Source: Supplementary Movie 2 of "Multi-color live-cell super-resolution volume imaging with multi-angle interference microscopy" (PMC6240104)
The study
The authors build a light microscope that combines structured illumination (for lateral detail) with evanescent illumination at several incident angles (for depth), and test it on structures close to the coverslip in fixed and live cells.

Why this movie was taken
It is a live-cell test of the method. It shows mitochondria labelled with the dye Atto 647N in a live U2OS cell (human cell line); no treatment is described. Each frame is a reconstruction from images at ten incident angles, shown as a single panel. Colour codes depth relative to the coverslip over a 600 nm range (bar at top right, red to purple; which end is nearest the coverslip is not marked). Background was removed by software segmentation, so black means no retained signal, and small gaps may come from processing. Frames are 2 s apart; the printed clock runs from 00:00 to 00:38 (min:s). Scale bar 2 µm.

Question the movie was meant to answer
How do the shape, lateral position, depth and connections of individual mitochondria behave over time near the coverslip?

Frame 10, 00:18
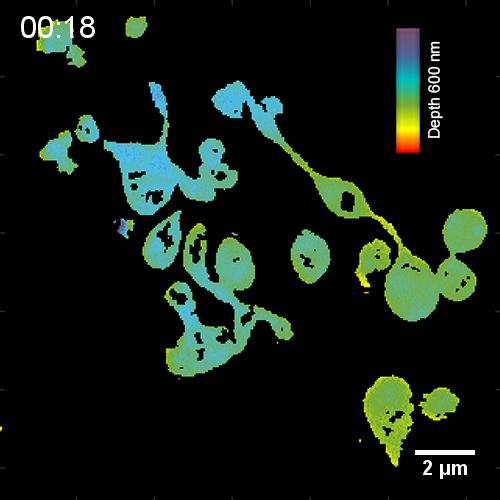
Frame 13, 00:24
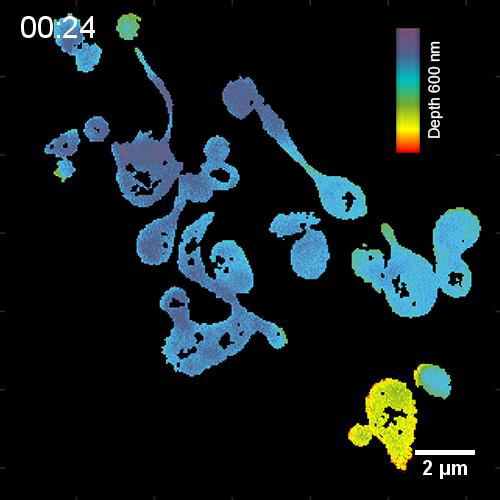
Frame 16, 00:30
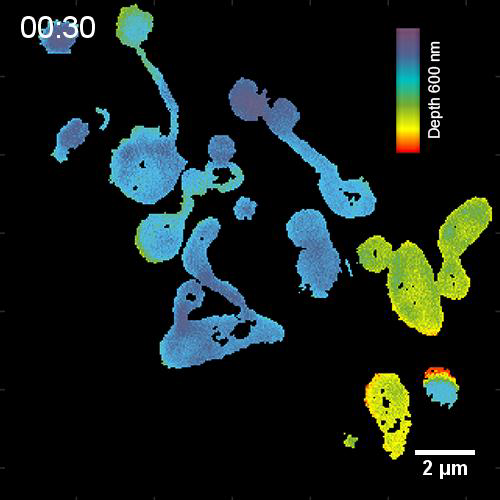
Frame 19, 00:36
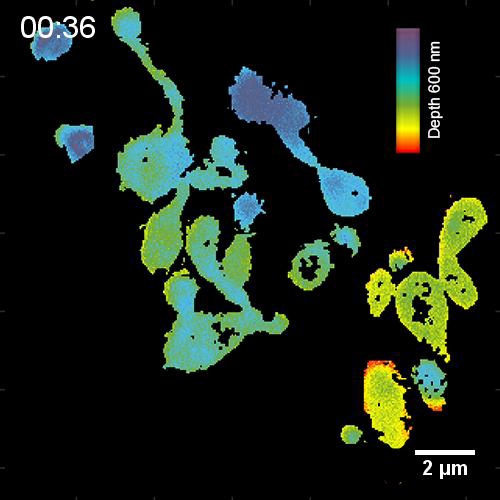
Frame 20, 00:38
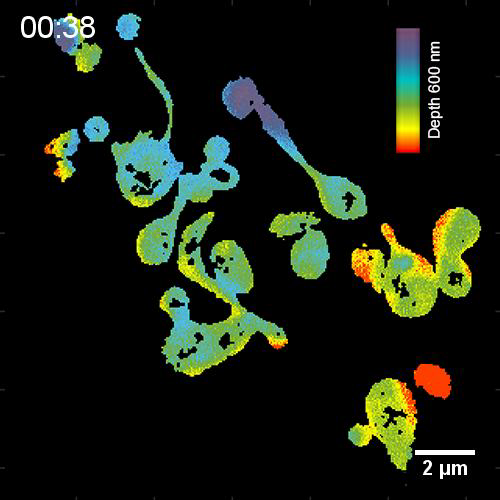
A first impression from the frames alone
Mitochondria change apparent depth one organelle at a time, mostly in the same direction and without returning. After the brief common shift at 00:18, the tapered mitochondrion moves along the depth scale at 00:22-00:24, the outer pair at 00:26, the terminal bulb at 00:28, the teardrop and its limb at 00:30-00:32, the cluster body at about 00:32, the central pair at 00:34 and the slender mitochondrion by 00:36. The chain and the small upper-left bodies hardly change. Touching organelles can differ: at 00:28 the swollen body has shifted while the slender mitochondrion beside it has not. The order is not a simple sweep, because the central pair lies between earlier shifters, so a single focus change or tilt explains it poorly. Real approach of each organelle toward the coverslip is possible. A guess worth testing is that part of the step is not height: depth is inferred from intensity across ten angles, so dye loss, depolarisation or fast motion during the angle series could bias it organelle by organelle.

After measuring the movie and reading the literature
Mitochondria appear to drop one by one
In one live human cell, six separate mitochondria or joined groups each switched to a shallower measured depth at a different moment over about 14 seconds, and a second rendering of the same data shows the same steps, but nothing available can say whether they truly moved or whether the intensity-based depth estimate changed.

First, the limits. This is one cell, one 38-second recording, without raw angle images, beads or a second label. The tests that would separate movement from a biased depth estimate cannot be run, so the cause is untested.

What is seen: colour was decoded into depth and boxed mitochondria followed. Most were steady until 20 s, apart from one frame at 18 s. Then 9 of 13 boxes, about six separate units, became shallower by 36 s: tapered mitochondrion at 22 s, outer pair 26 s, severed bulb 28 s, joined cluster and teardrop 30-32 s, central pair 34 s, slender one 36 s. Steps are 86-235 nm on the colour scale. At 26 s the pair has shifted and the touching bulb has not. The left chain never shifts. The first reader's sequence is right to frame 19. By the last frame 12 of 13 boxes are shallower, including the right chain and upper-left bodies, so the 'unshifted' comparison largely disappears. 'Without returning' rests on 2-16 s, and a few boxes rise again. The teardrop's limb and rim change before its core.

Colour here mixes intensity with depth. Movie 3 renders the same recording as a box, so footprints were projected into it and heights fitted separately. The same organelles step at the same frames (r = 0.79, n = 78, p < 0.0005), by 0.4-0.8 of the amount. That rejects a colour-map artefact for the late steps; it is not a biological repeat. In frames 1-9 agreement was weak (r = 0.22).

The comparison changes the 18 s frame: Movie 2 shows a mean shift of 118 nm, Movie 3 only 29 nm. It is mainly a display or scaling fault. The same frame is the first panel of Fig. 6b and gives the 296 nm end of the paper's 296-438 nm range.

Real approach to the glass (about 45%) and organelle-wise bias from residual background (about 40%) are nearly level. Neighbours that differ and the steady left chain favour the first or the second over one focus change. Growing segmented area, ragged late edges and the authors' warning about background favour bias. Dye loss alone is less likely, as this dye is thought to bind covalently.

The paper already reports downward movement after fission and shows the first three steps; its figure stops before the rest. Searches found no similar sequence. Modest lead, useful caution.

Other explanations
1. Organelle-wise estimate bias (about 40%, including dye loss). Residual angle-independent signal would flatten the intensity-versus-angle curve and make an object look shallower (inference). For: the paper says background 'leads to misleading depth information', also Supplementary Note 2; shared direction; growing masks and ragged edges at frames 18-19. Against: no consistent brightness fall (bulb 121->132, central 103->116, slender 93->101 with, cluster 108->74 against), but Movie 3 brightness may be normalised, so this is weak. Untested without raw data.
 Dye loss by depolarisation alone (about 8%): Atto 647N NHS ester keeps its pattern after fixation, attributed to covalent binding.
2. One focus, tilt or angle-calibration change as sole cause (about 5%). Against: left chain fixed, touching neighbours differ. For: nearly all boxes are shallower by frame 20; weak spatial order not excluded (p 0.15).
3. Lateral motion within a stack (about 5%). Against: overlap between frames is ordinary at most steps and shifts persist. For: overlap falls at frames 18-20 for central pair, bulb, side body, and at frame 20 for most objects.
4. Colour-map or normalisation artefact (under 5% for late steps; about 90% for most of the 18 s shift). Late steps appear in Movie 3; at 18 s all organelles lie off the curve by +52 nm, sd 13.

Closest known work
Nearest: PMC6240104 (source, opened): same cell; already reports downward movement after fission. Left as new: the continuation to at least six units with separate onsets, and the finding that the 18 s frame disagrees between Movies 2 and 3.
PMC6374485 (passages read): multi-angle TIRF with an explicit background term; bears on the bias rival, no live mitochondria in the passages read.
PMC7843436 and PMC5670236 (passages read): Atto 647N as live mitochondrial dye in U2OS; covalent retention; no depth in the passages read.
PMC2813265 (passages read): model of depolarisation spreading between heart-cell mitochondria; staggered, but in potential rather than depth.
PMC4595625 and PMC9146742 (abstracts only, not opened): live height measurement of other structures; light-stress pore opening.
Searches in checks gave no report of staggered axial steps of mitochondria; coverage is titles and abstracts of open papers only.

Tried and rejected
Nearest-RGB decoding quantised depth; replaced by hue. First Movie 3 display failed because frames are single-channel, fixed in a check. Steps following touching mask components: rejected by frame 14 pair and bulb. Planar sweep: not supported but not excluded. Brightness fall as a sign of dye loss: not consistent, weak test. Thickness in Movie 3: no output, untested. Movie 3 fits failed for the ring at frame 18 (-14 nm) and the upper-left body at frame 20 (14 nm); not used as evidence. Boxes were drawn by hand and fixed, so moving organelles can leak between boxes; the side-body box is the least reliable.

